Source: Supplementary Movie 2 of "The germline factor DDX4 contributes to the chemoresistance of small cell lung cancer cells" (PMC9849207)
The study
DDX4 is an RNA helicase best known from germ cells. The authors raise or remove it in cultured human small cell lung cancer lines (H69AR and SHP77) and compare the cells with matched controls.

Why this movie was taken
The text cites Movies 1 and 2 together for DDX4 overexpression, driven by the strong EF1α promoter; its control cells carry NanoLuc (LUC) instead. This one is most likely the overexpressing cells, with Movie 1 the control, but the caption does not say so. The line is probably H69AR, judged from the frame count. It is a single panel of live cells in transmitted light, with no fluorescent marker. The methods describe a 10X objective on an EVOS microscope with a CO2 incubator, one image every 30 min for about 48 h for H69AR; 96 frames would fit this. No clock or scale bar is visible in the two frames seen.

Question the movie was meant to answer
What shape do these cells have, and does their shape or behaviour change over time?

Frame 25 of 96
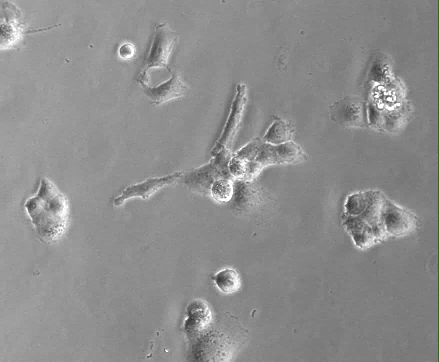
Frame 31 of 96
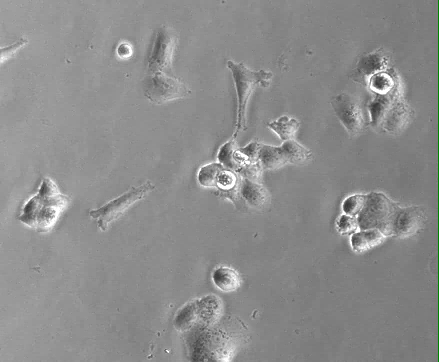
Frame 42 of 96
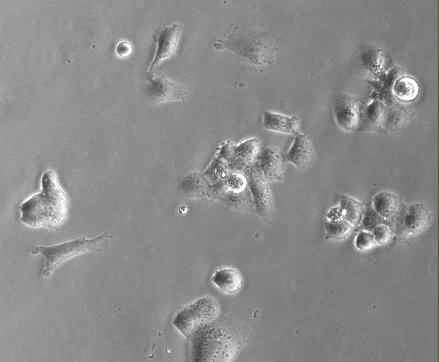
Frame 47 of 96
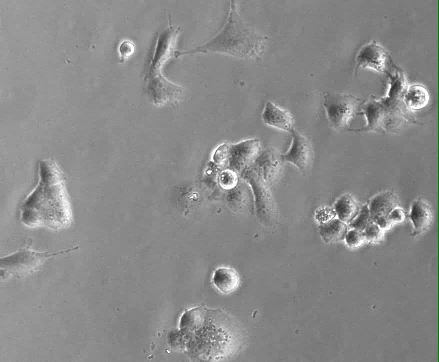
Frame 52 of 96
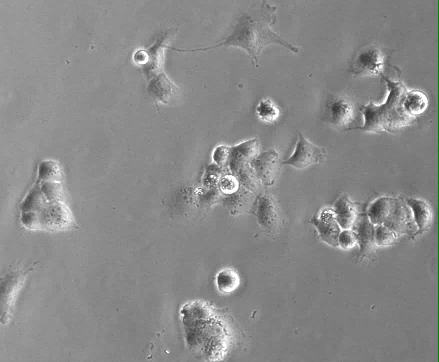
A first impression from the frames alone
The most motile, elongated cells all come from one division, as if the migratory state were inherited. Seen: one island cell divides at about frames 15-17. Both sisters leave the island, cross much of the field and pass through spindle, fan and star forms. Both then round within about 2 h of each other; one divides clearly and the other probably. The resulting daughters are again spindle-shaped or branched and mostly solitary. Most other cells in the island, left group and right group stay cohesive over the same 40 h. Known: daughters inherit protein and RNA levels, and sister cells often share behaviour and cycle length. Inference: a motile state, or a higher level of a driver such as transgene expression, may pass down this lineage, so the movie's scattering would mostly reflect one clone. This matters for the DDX4 question because it would reduce the effective sample to one lineage. The alternative is that any cell escaping a group looks like this.

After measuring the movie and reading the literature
Showcase wandering cancer cells are two sisters
The two stretched, wandering cells that the paper marks as "random transformation" are sisters from one division of a cell that was already spread and moving, so in this one field they are one family and not two independent events; whether the state is inherited is untested.

The test that would show inheritance, comparing sisters with unrelated cells in many fields and measuring DDX4 in each, cannot be run here. What follows is one family from one founder.

The family is real. At the start a cell at the upper left of the central island is already flat, fan-shaped and shifting. It divides at frame 17. Both daughters become spindles and have left the island by frames 31-33. The upper one divides at 58. The other reaches the left edge, rounds at 61, and two cells later occupy that spot. Three of three tracked granddaughters are spindle-shaped or branched. Of seven solitary spread cells that I followed, six belong to this lineage; one, at upper left, does not. "All" is therefore wrong.

The two sisters move most: mean two-hour steps of 22 and 29 px against 5-7 px for two island neighbours. The granddaughters do not keep that up. Their steps, 13-14 px, match those of the unrelated spindle (12 px), and they travel only 20-41 px net. Automatic aspect ratio does not set the sisters apart either (1.5 and 1.8, against 1.85 for one LUC object). Cells at lower right also become angular and thread-linked late.

Two readings remain close. A state present in the mother may have persisted through division: mother and daughters look alike, and one unrelated division left its daughters side by side. Or any cell freed from a group in this line may spread and move, as the unrelated cell did. Isolated LUC and KO objects move little on average, but they are different lines at unmatched scale. The sisters' two-hour agreement in mitosis has no unrelated comparison here, and such likeness is ordinary in lineage trees (abstract).

The useful part concerns the source figure. Fig. 1d is this movie, and its two white arrows, captioned "random transformation into the mesenchymal state", mark these two sisters. They are not two independent events, and their mother already had a spread shape at time zero. The supplement confirms the movie is DDX4-OE. The methods track centroids and mention no kinship. Fig. 2 pools many measurements, apparently from other fields, so the motility result is not overturned.

Sister likeness in a lung cancer line is already reported for death mode and morphology, and H69 has a mesenchymal-like subline. This is a new case of a known kind and a caution about counting related cells as independent.

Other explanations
1. Freedom from contact (about 40%): any OE cell that leaves a group spreads and moves. For: U, the one unrelated single spread cell, does the same, 12.1 px per step; granddaughters move less as they touch neighbours; late loosening elsewhere. Against: isolated LUC and KO objects scarcely move, but those are other lines at unmatched scale, so this does not refute it within OE.
2. Chance grouping in a motile population (about 12%). For: 1 founder, late elongation elsewhere. Against: 6 of 7 followed cells share a lineage, though these are not independent.
3. Tracking error at the left edge (about 3%). Against: B stays partly in view from 46 to 61 and cells emerge at the same place. A's branch is unaffected.
4. Random DDX4-driven transformation, the paper's wording: not excluded for the founder; the two arrowed cells are not two independent events.

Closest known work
Nearest opened: PMC6039982 (opened in part). A549 lung cancer pedigrees under a toxin; sister cells tend to share death mode, and sister morphology is shown alike. Same: likeness within pedigrees of a lung cancer line. Differs: not migration, not SCLC, no DDX4.
PMC9849207 (source, opened in part): same cells arrowed, called random; kinship not mentioned.
PMC6447157 (opened in part): lineage trees of bone marrow stromal colonies with cell spread area and twin asynchrony; not cancer.
PMC4069054 (opened in part): H69 has an adherent mesenchymal-like subline (H69V) differing in migration; no live pedigrees.
PMC7018508 (abstract only): cycle-length correlations out to second cousins in cancer lineage trees.
PMC10468890 (abstract only): highly and weakly migratory breast cancer cells sorted by phenotype.
From memory, untested: mirror-like paths of sister 3T3 cells; search 34 did not find it.
Left as new: only that the two arrowed example cells of Fig. 1d are sisters of an already spread mother.

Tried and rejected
Rejected: loss of B at the left edge; drift or repeated frames; "all elongated cells are one lineage" (U; right-hand cells); "any division disperses daughters" (1 counterexample). Tried without support: automatic aspect ratio did not distinguish the lineage. Automatic segmentation could not split touching cells, hence hand tracks. C1 and C2 serve as neighbours; I did not verify that they are sisters. Not done: whole-field sister-versus-unrelated statistics, unrelated cycle times, matched pixel scale between movies, and tracking of M3.

